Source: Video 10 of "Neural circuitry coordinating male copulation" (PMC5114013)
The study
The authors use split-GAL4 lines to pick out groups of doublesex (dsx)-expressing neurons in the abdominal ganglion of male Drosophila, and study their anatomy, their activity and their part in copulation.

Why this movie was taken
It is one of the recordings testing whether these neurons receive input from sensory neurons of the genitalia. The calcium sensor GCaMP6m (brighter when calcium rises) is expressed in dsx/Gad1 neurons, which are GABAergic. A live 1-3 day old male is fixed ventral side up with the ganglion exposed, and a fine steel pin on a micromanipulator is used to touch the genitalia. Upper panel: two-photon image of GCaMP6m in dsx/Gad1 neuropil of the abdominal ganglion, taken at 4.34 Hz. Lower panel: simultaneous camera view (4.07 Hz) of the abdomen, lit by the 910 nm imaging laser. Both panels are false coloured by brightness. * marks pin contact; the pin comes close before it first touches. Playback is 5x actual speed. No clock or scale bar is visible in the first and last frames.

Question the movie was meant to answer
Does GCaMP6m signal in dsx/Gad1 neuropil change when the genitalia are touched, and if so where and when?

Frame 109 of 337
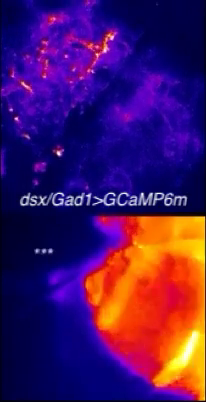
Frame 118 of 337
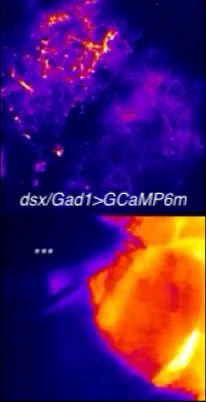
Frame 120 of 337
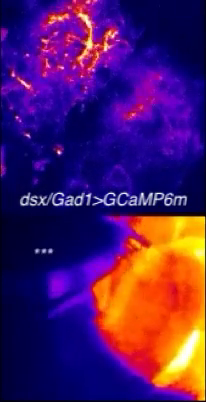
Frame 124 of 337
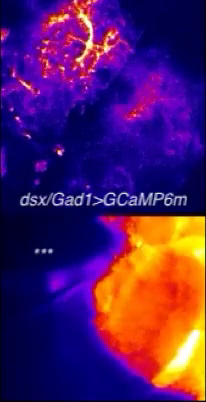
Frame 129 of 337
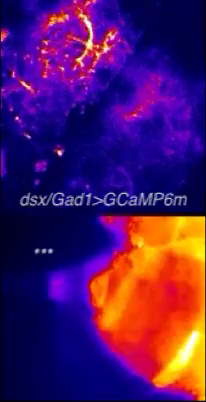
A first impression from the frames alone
Marked light contact gives no visible response; the rise starts when the genital plates are displaced. Frames: the contact mark is on by frame 109, but the neuropil is still near its resting pattern at frame 116. It brightens at about 118-120, when the tip is pushed in and a gap opens beside the plate. In the second touch the neuropil is still quiet at the first marked contact (241) and bright by 244, once the plate is pushed. The response therefore follows deformation better than contact. Inference: these neurons may need many bristles bent together, or may receive input from receptors that sense cuticle strain or plate position. Such a threshold would let them report firm genital coupling rather than incidental touch. The background does not mention a threshold.

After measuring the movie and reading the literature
Touch response starts with pushing, not marked contact
In one of four filmed touches of male fly genitalia, the nerve cells stayed quiet for about a second after the film says the pin made contact and brightened only around the time the genital plates were pushed in, but this may simply mean the contact mark was placed early.

First, what is missing: whether the pin truly pressed on the genitalia when the mark appeared, and with what force, cannot be measured here. The claim that light contact is ignored needs that test, and it rests on one of four marked touches.

Male flies carry touch bristles on their genitalia, and the source paper shows that GABAergic doublesex neurons in the abdominal ganglion respond when a pin touches them. The first reader noticed that here the neurons stay dark at the start of marked contact and brighten when the genital plates move.

For the first touch that timing is there. The mark appears at frame 108. For about 1.2 s the signal stays slightly below its earlier level, with no hint of the later pattern. It lifts at 115-117 and climbs steeply from 118, when the tip is pushed in and a gap opens. A simple edge measure has the plates moving just before the signal; a brightness-corrected one has clear movement two frames after the first lift. So the steep rise goes with the push, but the order at the very start is open. Movement of the ganglion and slippage between panels do not explain the rise.

The second touch cannot separate contact from deformation: plates and signal start within two frames of the mark. In Video 9, the glutamatergic counterpart, marks and displacement coincide in both touches. The average trace in Figure 7i also rises at about touch onset.

The likeliest reading, about even odds, is a mark placed before effective loading. The pin lies at marked frame 112 where it lay unmarked earlier, although it did shift at the mark itself. True insensitivity to light contact remains possible; the small feet before both steep rises suggest a graded response, which a nonlinear indicator can make look like a threshold (established knowledge).

Strain or position receptors are not supported: in the single held touch of Video 9 the signal falls while displacement lasts and rises slightly at release. That suits bristles, which fire at deflection onset, but was seen in other neurons and could be central adaptation.

The paper does not discuss force, latency or threshold in the passages read. Figure 7h does show a slow foot before a steep rise in three of three touches. No paper found tests this in these neurons.

The observation stands for one touch; its cause is undecided. Calibrated force on single bristles would decide it.

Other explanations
1. Real light contact below what the population signal shows (input threshold, or GCaMP6m nonlinearity): about 30%. For: the mark as given and the pin movement at 106-110. Against a strict threshold: small feet (3-8% of peak) before the steep rise in 2 of 2 touches here. No force measured; 1 of 4 touches.

2. Pin reached a responsive bristle group only at about 115 (place, not force): about 12%. For: the paper invokes regional stimulation for its patchy maps; shadow moves between 108 and 118. Bristles are not resolved, so untested.

3. Strain or position receptors: about 5%. Against, by analogy with vGlut only: in the 1 held touch of Video 9 (about 70 frames) the signal falls from 85 to 63 (baseline about 60) while the edge stays displaced, with a small rise (63 to 68) at release. Adaptation could be central. The paper associates terminalia dsx sensory neurons with bristles and my keyword search found no chordotonal or campaniform account. Not excluded.

4. Motion, focus or panel desynchronisation as the cause of the rise: about 3%. Registration, soma and repeat-frame checks and matching response maps in both touches (r = 0.95) argue against.

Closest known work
Nearest: PMC5114013 (opened, source). Same neurons, same stimulus; reports and plots the response to genital touch. Left as new: only that in 1 touch the rise waits for visible plate displacement.

PMC5110242 (opened, passages; Insight on the same paper): input from doublesex bristle neurons; no intensity dependence in the passages read.

PMC10104782 (opened, passages): deflecting fly touch bristles evokes a receptor potential and spikes at stimulus onset; other body region, sensory neuron not central neuron.

PMC9007984 (opened, passages): male genital mechanosensory neurons affect copulation duration and persistence; no contact-versus-displacement test in the passages read.

PMC5813025 and PMC3878553 (not opened, search listings only): touch-intensity coding in leech interneurons, high-threshold mechanosensor in C. elegans; leads only.

No paper found tests a contact-force threshold in dsx/Gad1 neurons in 7 searches, which cover only open papers' titles and abstracts.

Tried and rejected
- Motion, focus and panel drift as the cause: tested, not supported.
- Weak response during marked light contact: none found; the same measure does detect the 3-8% feet.
- Touch 2 as an independent repeat: rejected.
- Displacement first, then signal: not resolved. Edge measure gives displacement at 115 and signal 116; brightness-normalised shift gives 118. During the signal's decay residual edge shift is 3-5 px with 20-70% of peak, so the displacement-signal relation holds only for the rising phase.
- Edge shift within the marked quiet window: up to about 1.6 px, but the same flicker occurs at 105-107 before the mark, and normalised shift is within 0.5 px for 105-114.
- Unmarked early event: the edge steps about 1.4 px at 58 and the arc rises about 10% at 61-62 (step 4.9 against a maximum of 2.4 in other quiet frames; map correlation 0.53). Possibly a faint response to an unmarked brush, which would count against a strict threshold; its slow decay also lowers the 108-114 signal. Compression and flicker make it unsafe.
- Mark detection by ROI brightness in Video 9 failed; replaced by template matching.
- Matching Video 10 to Fig 7h: failed.

